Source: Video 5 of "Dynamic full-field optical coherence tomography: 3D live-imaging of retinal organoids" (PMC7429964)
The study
The authors use dynamic full-field optical coherence tomography (D-FFOCT), a label-free method, to image living retinal organoids grown from human induced pluripotent stem cells.

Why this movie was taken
It follows one organoid at day 42 of differentiation (D42), at one image per minute for about three hours; the printed clock runs from 0 to 179 min. The supplement says the organoid contains a rosette, but nothing in the frames labels it. The text numbers some videos differently from the supplement; this identification rests on the file caption, file order and clock. No treatment is mentioned; the cell line and imaging depth are not stated. There is one panel and no dye or fluorescent marker. Colour comes from fluctuations of back-scattered light caused by subcellular motion: hue gives mean frequency, from blue (slow) through green to red (fast); brightness gives fluctuation amplitude; dull colour means a broad range of frequencies, as in noise. Scale bar 50 µm.

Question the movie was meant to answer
How do the organoid and its cells, especially in the rosette, behave over three hours?

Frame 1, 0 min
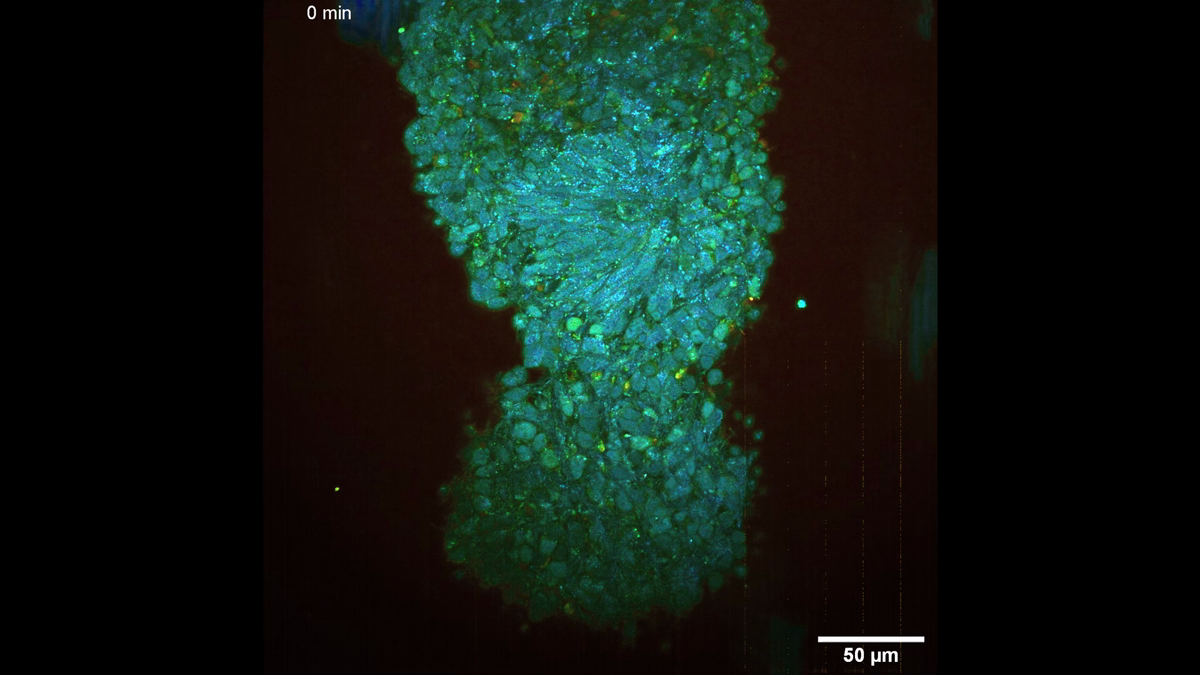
This retinal organoid, grown from human iPS cells, is a living tissue in which cells are organising themselves into neuroepithelium. In other retinal organoids around this age, cycling progenitors coexist with newborn neurons, including early photoreceptor precursors. A rosette forms when such polarised cells gather their apical ends, joined by junctions, around a small centre, with their bodies radiating outward. Progenitor nuclei normally shuttle along that axis and divide at the apical side.

Here the elongated cells converge on a focus within the broader part of the organoid, which is very probably the rosette the supplement mentions. At the focus sits a small ring, roughly 10 µm across, with moving granules inside; it fluctuates about as strongly as the rest of the rosette, so an open lumen is not shown. Rounder, less aligned cells surround the rosette and fill the neck and the far lobe. Without any label, contrast comes from moving organelles, probably mitochondria and vesicles in large part. The rosette cells fluctuate strongly but slowly and carry many intense granules, so their cytoplasm appears active. Two rounded cells at the rosette's outer edge, near the neck, fluctuate faster than their neighbours; they could be mitotic, stressed or dying, and a single frame cannot decide.

The next three hours will test whether the rosette keeps its architecture while its cells migrate, divide or die.

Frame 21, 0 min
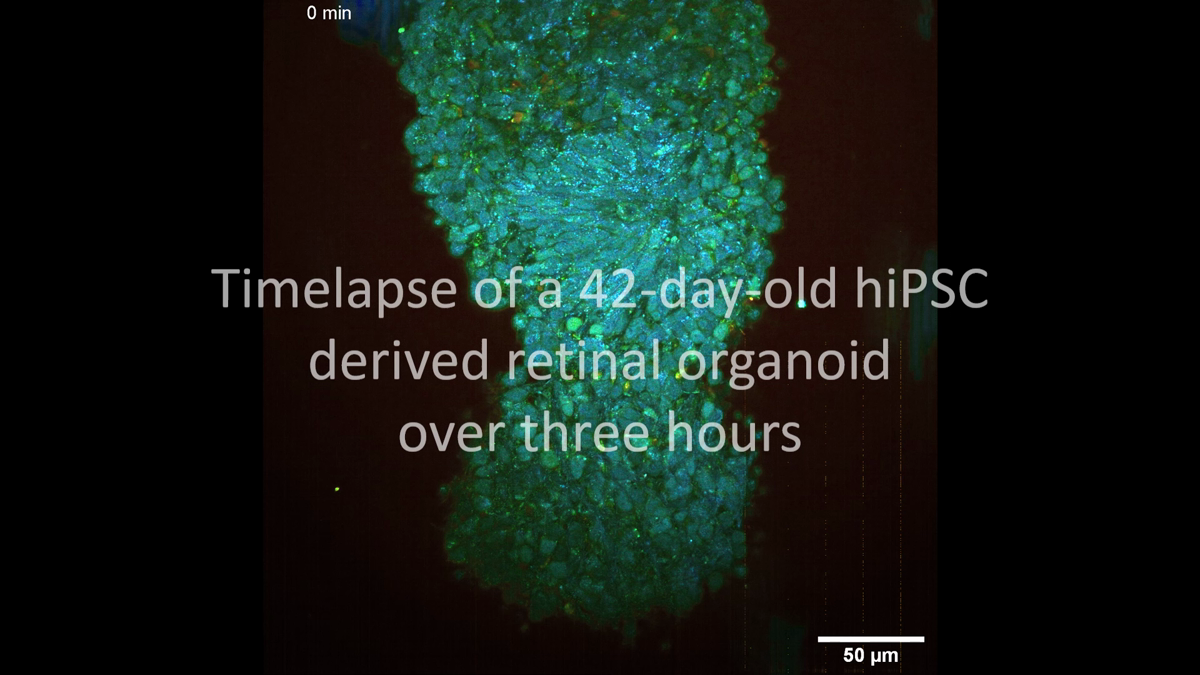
The organoid has not had time to do anything here: the clock stays at 0 min while a title fades in over the same image, so the unchanged rosette, neck and far lobe say nothing yet about how stable the tissue is. The title does confirm that this is a 42-day-old hiPSC-derived retinal organoid followed for three hours.

The two faster-fluctuating rounded cells beside the neck are likewise the same measurement shown again, so whether they are dividing, stressed or dying remains open. Time should separate these possibilities: a mitotic cell would normally stay round for roughly an hour or less and then split in two, whereas a dying cell would more likely bleb, fragment or lose its organelle motion. The state at 0 min remains the baseline for judging the rosette and its neighbours.

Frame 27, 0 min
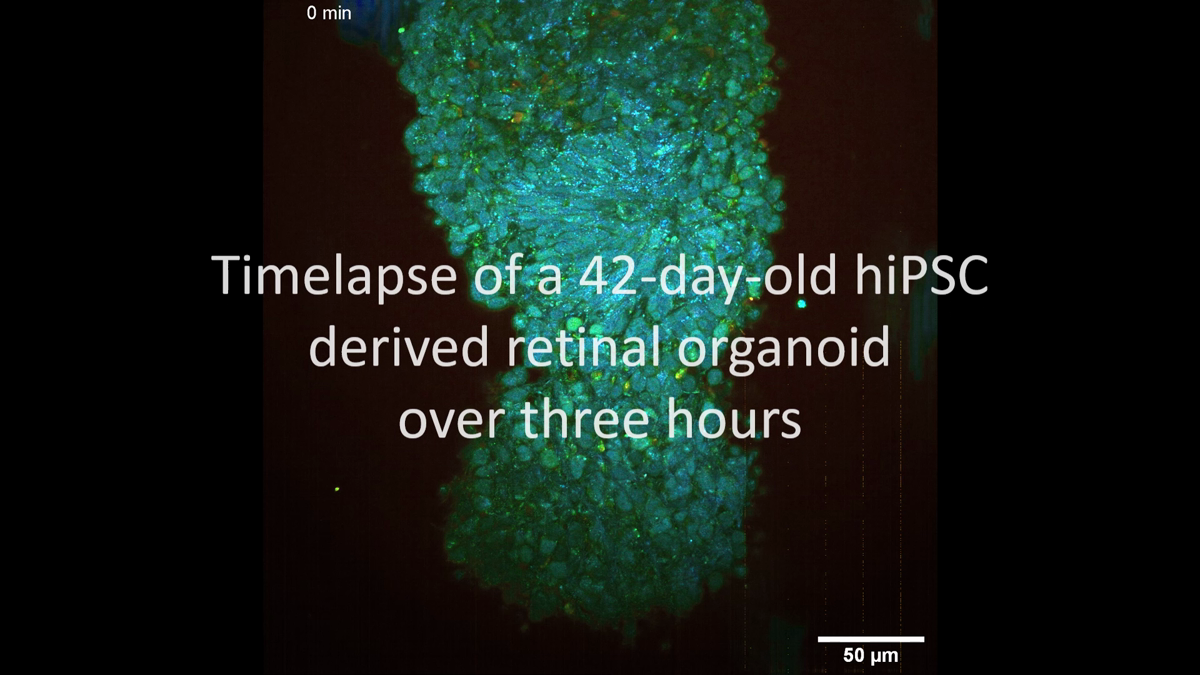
The organoid still has no elapsed time in which to act: the clock remains at 0 min and every cell in the rosette, neck and far lobe is unchanged, because the same measurement is being held while the title brightens. This stillness is therefore no evidence that the tissue is stable.

The single measurement does already contain subcellular motion, since in this method each image is computed from a short burst of fluctuations, typically lasting seconds. It shows the far lobe's cells fluctuating less strongly than those of the rosette. Their organelles may be fewer or less mobile, but this lobe may also simply return less light or lie partly out of the imaging plane, so weaker signal cannot yet be read as lower metabolism. If the difference is physiological, it should persist or change cell by cell over the coming hours; a shift of the whole lobe together would point to focus instead.

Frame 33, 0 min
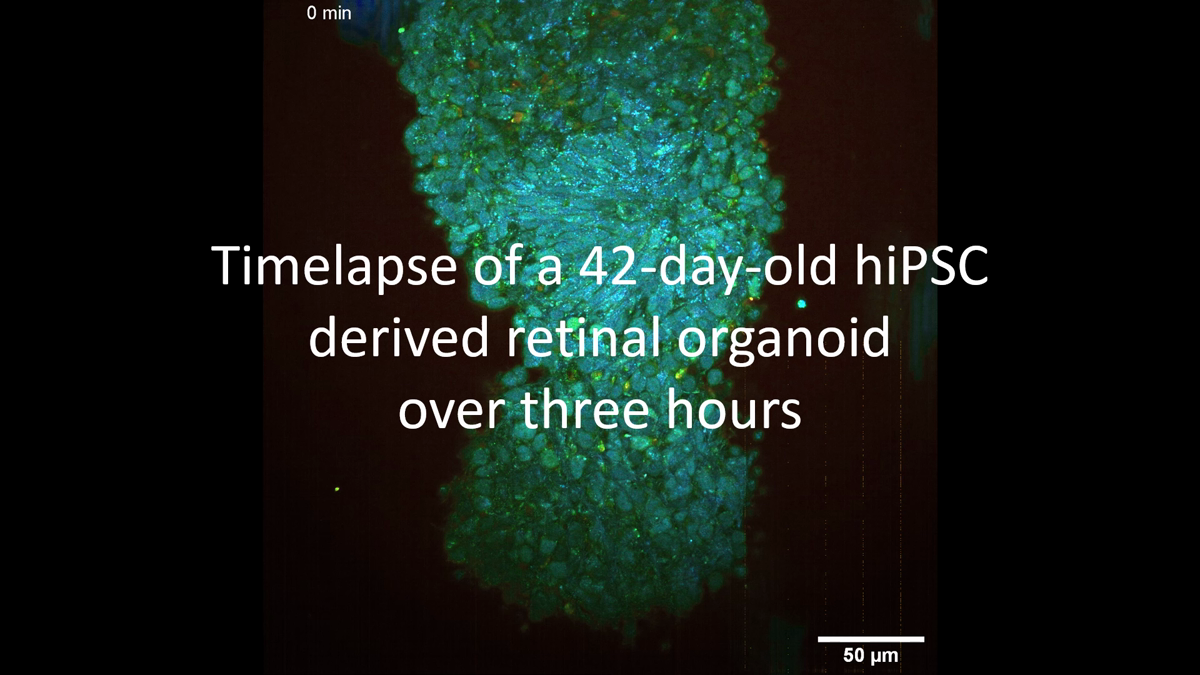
The organoid has still not advanced in biological time: the clock stays at 0 min and every cell keeps its place and fluctuation pattern while only the title moves and brightens. Nothing can yet be said about migration, division or death, in the rosette or elsewhere.

The held measurement does show one more feature worth following. Along the organoid's free margin, cells bulge outward as rounded, individually outlined bodies rather than forming a smooth, continuous epithelial sheet, in contrast to the tightly aligned cells of the rosette. These marginal cells are probably less polarised or less firmly joined to their neighbours, although a cut surface or the angle of the optical section could give the same outline. If they are loosely attached, they should shift or detach more readily than rosette cells once time starts to run.

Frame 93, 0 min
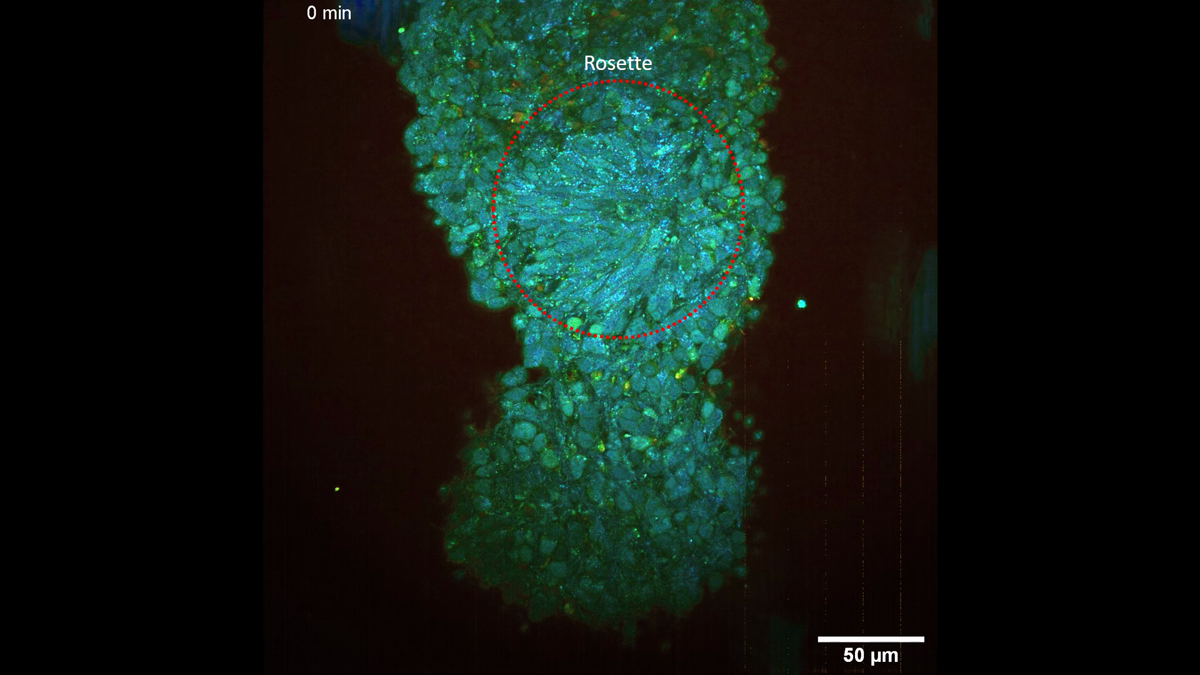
The organoid has still had no time to act, as the clock reads 0 min and its cells are unchanged, but the authors now outline the rosette. Their outline confirms the earlier identification and corrects the assumption that the frames would carry no label.

The rosette is about 120 µm across, and its radial order is uneven. Long, slender cells fan toward the focus from the side opposite the nearer free margin and from the neck side, whereas cells toward that margin look shorter and rounder. The optical section probably cuts some cells lengthwise and others obliquely, though parts of the rosette may also be less well polarised.

The two faster-fluctuating rounded cells sit right on the outline, at the presumed basal side. Since neuroepithelial progenitors usually divide apically, this position makes a typical progenitor mitosis less likely, without excluding a non-apical division, stress or death.

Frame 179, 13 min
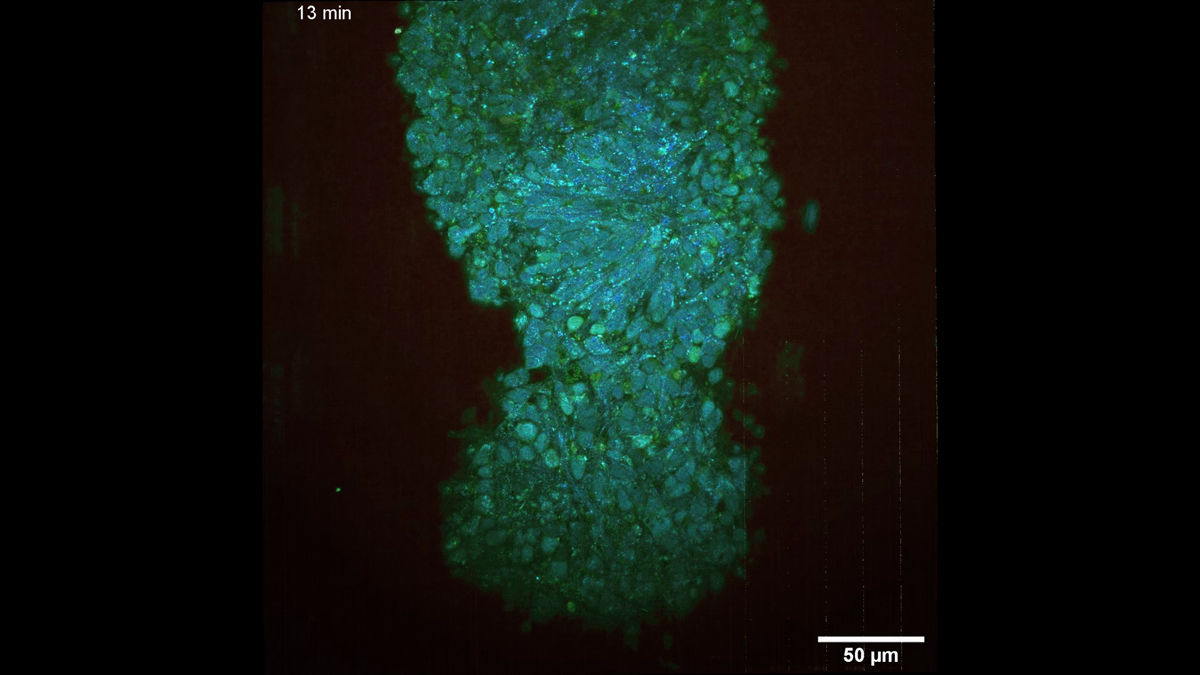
The rosette holds its architecture through these first 13 minutes of real time. Its slender cells keep their radial alignment, and the small ring stays at their point of convergence, which fits an anchored apical junction zone, though no junctions are visible. Granules inside the cells change from minute to minute while the cells barely move, so organelle traffic runs much faster than tissue rearrangement. The marginal cells also stay attached, giving no support yet to the idea that they are loose.

The fastest-fluctuating spots in the neck and around the rosette are almost all gone by the next measurement, at 2 min. A loss so widespread and complete points to sample motion during the first measurement rather than to many organelles slowing together.

The two rounded cells remain whole and in place, which is too short a test to separate division from stress. Within the rosette, toward the nearer margin, a cell already present at 0 min gains a rounder, sharper outline by 9 minutes; it may be rounding up or entering focus.

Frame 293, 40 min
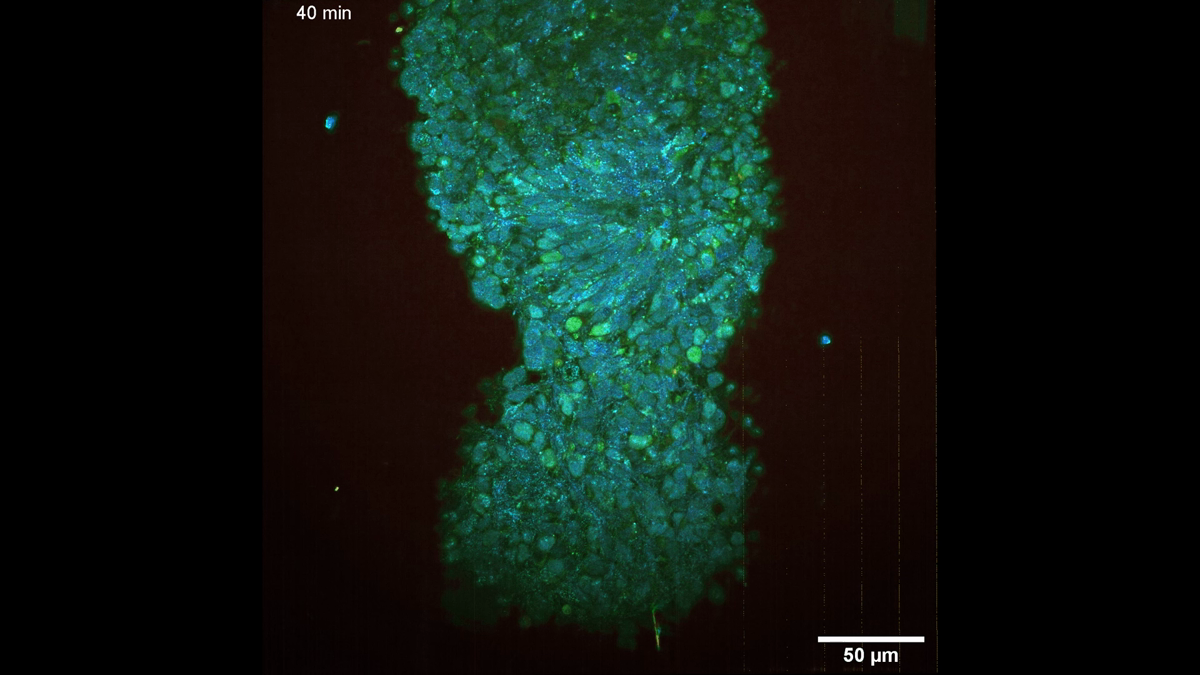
The rosette keeps its form through 40 min while a few cells change their internal activity. Its slender cells still converge on the same centre and the marginal cells stay attached, so any rearrangement remains slow.

The two rounded cells beside the neck have neither split nor fragmented. Both now fluctuate more strongly and faster, and the second has become more angular. After 40 min without cleavage, ordinary mitosis is less likely, though a prolonged one is possible. A third cell, at the neck's opposite margin, gains the same signature from about 17 min and looks rounder by 40 min. These bodies are only about 8 µm across, so much of the signal may be nuclear. Stress or early death is my guess, but neither is shown.

Between 35 and 40 min the far lobe gains granules and contrast throughout, alongside brightening elsewhere. This suggests a focus or scaling change, so its earlier weakness was probably partly optical.

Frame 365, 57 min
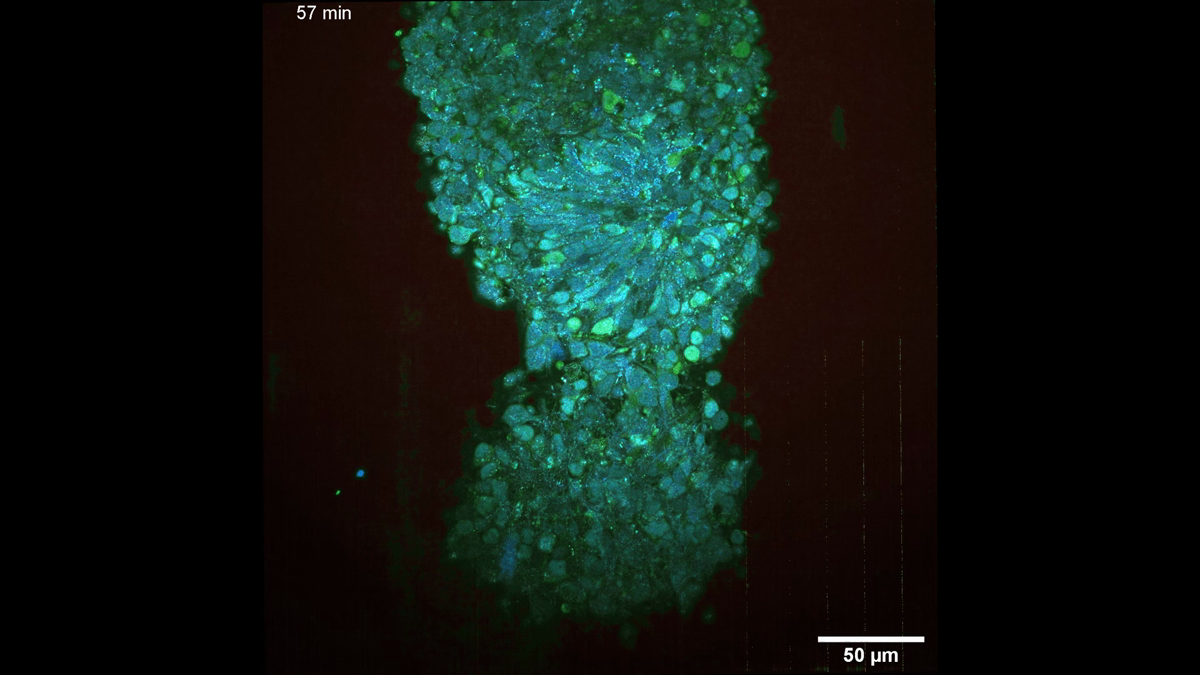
The organoid loosens at the neck while the rosette holds. Dark gaps grow slowly on both sides of the neck from about 45 min, then the gap on one side nearly doubles between 53 and 55 min, leaving rounded cells standing apart and thin processes exposed. Weakening adhesion, perhaps from stress, could explain the slow part; so sudden a step, with the far lobe dimming, more likely includes a change of optical section. Many cells just outside the rosette's core also look rounder, with stronger fluctuations and sharper outlines. Inside the rosette the slender cells still point to the same centre, where the earlier ring has given way to a darker spot. This may be a small lumen coming into the section or opening.

The two fast-fluctuating cells by the neck remain undivided near one hour, further weakening ordinary mitosis. The first looks slightly smaller, the second broader and more angular, so they may not share one fate. The third stays bright beside a neighbour that has become rounder; that neighbour was already there, so this is not a division. Another cell at the rosette's outer edge, spindle-shaped at 48 min, gains stronger fluctuation from about 53 min. Beyond the rosette, a fast-fluctuating cell holds a dark, vacuole-like void from about 40 min, possibly a sign of stress.

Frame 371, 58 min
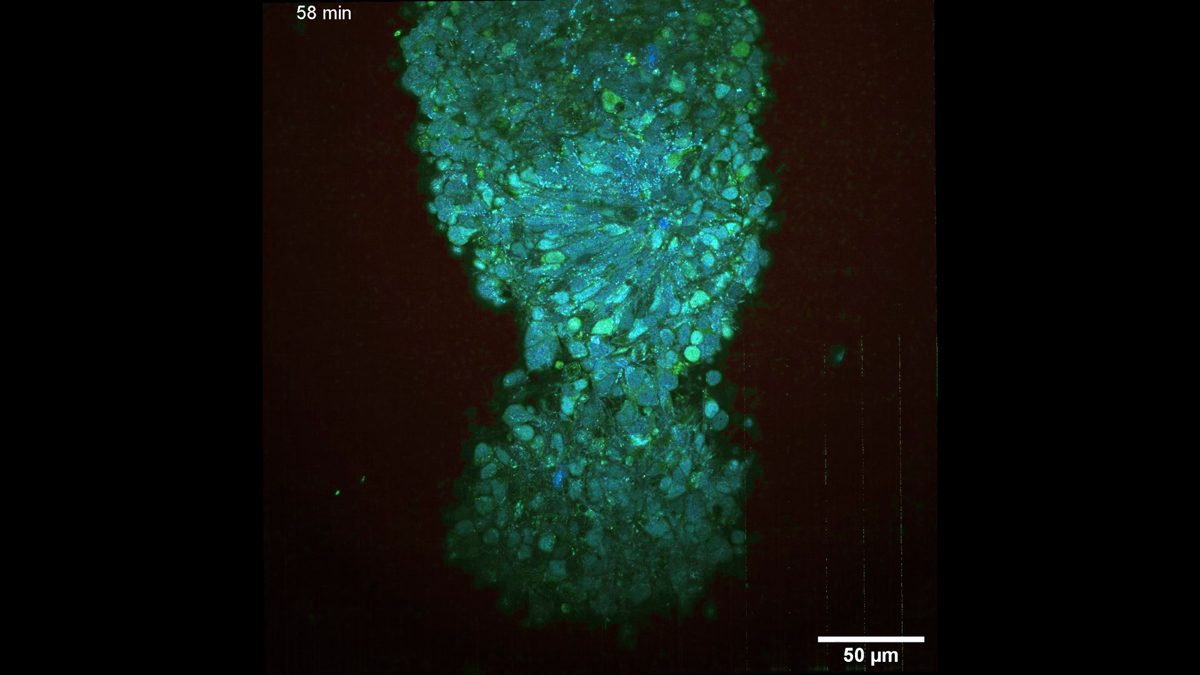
The organoid does not visibly rearrange in this single minute. Rosette cells keep their convergence on the small dark centre, the gaps beside the neck stay open with the same rounded cells and thin processes, and the three fast-fluctuating cells remain whole. The dark void in the cell beyond the rosette also persists, so it is more than momentary flicker, though whether it is a vacuole remains open.

The contrast of cell outlines and the depth of the rosette's centre are the same as at 57 min. The sharper outlines and rounder look gained over the preceding minutes are therefore not the product of one lucky frame, although a slow focus change could still contribute to them.

Organelle granules again redistribute within stationary cells, consistent with rapid intracellular traffic. Larger slow-fluctuating patches vanish from the far lobe and neck while others appear elsewhere; they ignore cell borders, so they are probably drifting material or artefact rather than cells changing activity.

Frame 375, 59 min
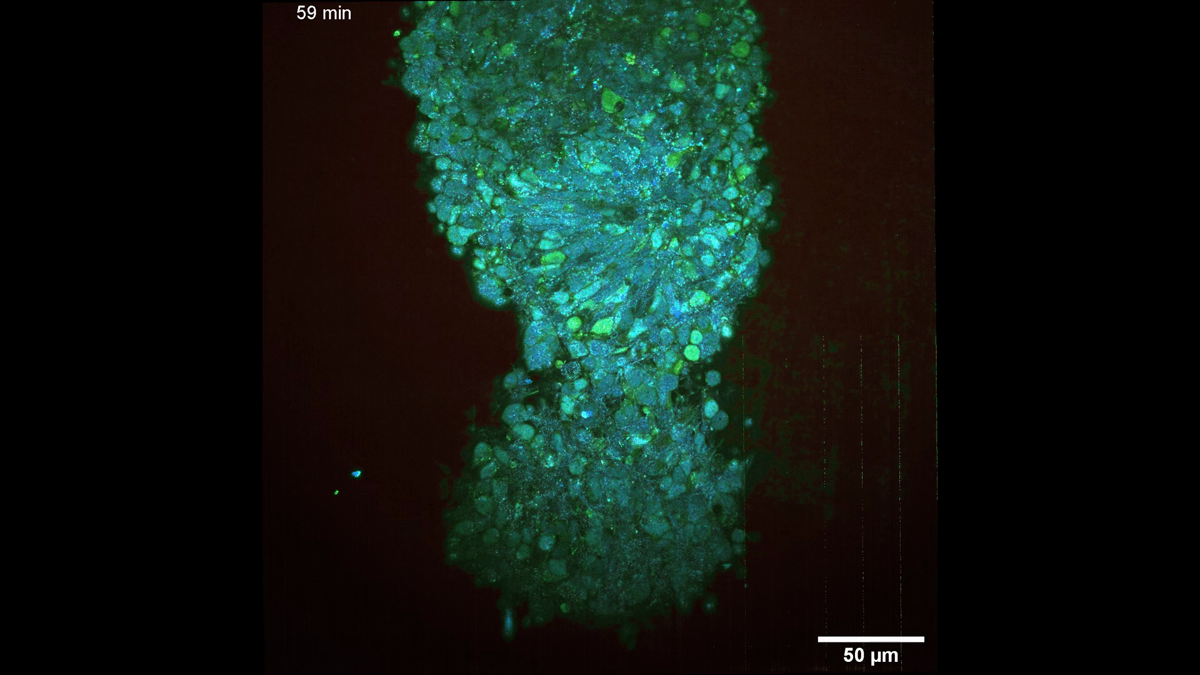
The organoid makes no visible rearrangement in this minute. Rosette cells still converge on the same dark centre, the neck gaps stay open, and the three fast-fluctuating cells stay whole with their shapes unchanged. The cell with the void also keeps it, so none of them is completing division or breaking up on this timescale.

Fine granular and thread-like signal strengthens between cell bodies through the neck and far lobe. It could come from organelles moving in thin processes, but its simultaneous spread, along with faint new signal in the medium, points more to slight sample motion or a focus shift than to a coordinated rise in transport.

Beside the neck gap, one rounded body stands out for coarse granules around a dark interior. It was already there at 58 min, and its granules now fluctuate more slowly. It may be a degenerating cell or one loaded with vesicles, but this could be flicker. The slow patches have relocated again, supporting drifting material or artefact.

